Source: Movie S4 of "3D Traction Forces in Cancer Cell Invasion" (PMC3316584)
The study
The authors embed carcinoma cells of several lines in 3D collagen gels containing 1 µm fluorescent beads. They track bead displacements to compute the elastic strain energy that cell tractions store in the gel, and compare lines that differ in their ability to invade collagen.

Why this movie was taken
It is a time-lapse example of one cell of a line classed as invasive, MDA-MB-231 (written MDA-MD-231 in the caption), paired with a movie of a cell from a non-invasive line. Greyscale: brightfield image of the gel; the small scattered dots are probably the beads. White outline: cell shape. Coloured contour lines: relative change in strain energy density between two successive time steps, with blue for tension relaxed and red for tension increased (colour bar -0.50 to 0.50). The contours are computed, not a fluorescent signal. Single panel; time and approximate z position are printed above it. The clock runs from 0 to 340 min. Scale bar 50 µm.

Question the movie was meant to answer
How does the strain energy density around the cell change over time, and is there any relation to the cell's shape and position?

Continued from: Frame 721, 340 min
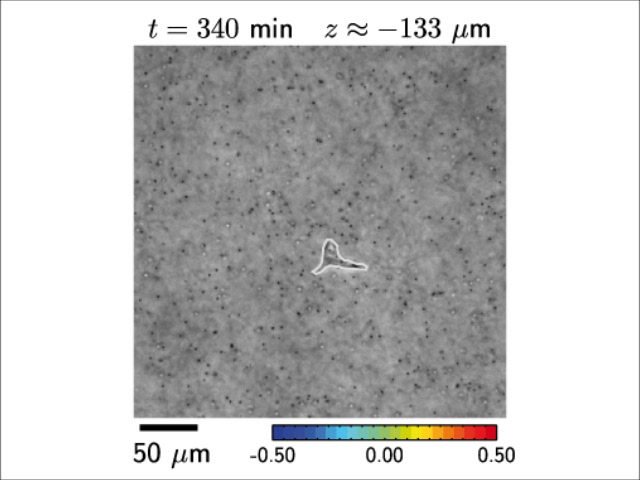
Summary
This MDA-MB-231 cell invades collagen in repeated cycles: it extends processes, probably grips fibrils through integrins, pulls with actomyosin, and lets go. The gel stores that pull as elastic strain, and each map reports only its change over the step that follows its time label. The cell starts as a forked spindle and advances fork-first, in uneven steps, until about 120 min. Its front then withdraws between 120 and 160 min while the gel ahead springs back, and by 160–180 min the cell is compact and unpolarised. By 200 min it extends two opposite processes, keeps one, and moves off on a course turned by about 40° from the first. Between 260 and 280 min it forks while the gel loads; between 280 and 300 min it shortens during the strongest gain, and from 300 to 320 min it releases much of it. It ends three-pointed, with a thin spike growing between 320 and 340 min. Net movement is about 85–90 µm in the plane, along a path of about 140 µm, with roughly 16 µm of net change in depth.

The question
Partly answered. Strain energy density fluctuates in local bursts of loading and release rather than rising steadily, and the largest changes (maps at 0, 120, 260, 280, 300 and 320 min) peak 13–24 µm from the cell edge and shift as it moves. Bead motion supports reading each map forward: its correlation with the map is 0.76 in the following step and 0.02 in the preceding one, and the non-invasive cell's movie shows the same. Gains then often accompany extending processes (0–20, 180–200, 260–280, 320–340 min) and releases accompany withdrawal (40–60, 120–140, 200–220 min, slightly 300–320 min). The strongest gain accompanies a shortening cell, as contraction against firm grips would. The relation is loose: the 160 min gain occurs beside a rounded cell, the cell also advances during relaxation or little change, and beads in the plane do not confirm the 160, 180 or 320 min gains. The non-invasive A-431 cell, compact and staying within about 10 µm of its start, makes bursts of comparable height on the same scale, so bursts alone do not mark invasion. Distant patches show that error is present, and two cells cannot establish cause.

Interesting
1. The cell loses polarity, then moves off at about 40° to its first course rather than resuming it. A new direction may be chosen by which process keeps its grip, or by fibrils and tracks it meets; traction can leave lasting changes in collagen [PMC5635002]. I am sure of the shape sequence and the turn, but the cause is a guess. Reflection imaging of the fibrils, with a polarity marker and protease inhibition, would test it.

2. Loading often peaks 15–50 µm from the visible cell edge. Force may travel along fibrils, or processes may lie out of the plane. The offset is clear; its cause is not. Imaging membrane and fibrils in full 3D, then cutting the linking fibrils by laser, would separate these.

3. Similar displacement accompanies strong loading, relaxation or little change, while the non-invasive cell loads its gel without travelling. Invasion may depend less on the size of a burst than on turning it into a shifted grip, with a polarised shape and a rear that lets go. My confidence is low to moderate, because one map reports change and not total strain. Measuring absolute strain against a relaxed reference in many cells of both lines, with myosin inhibition and varied pore size, would test it.

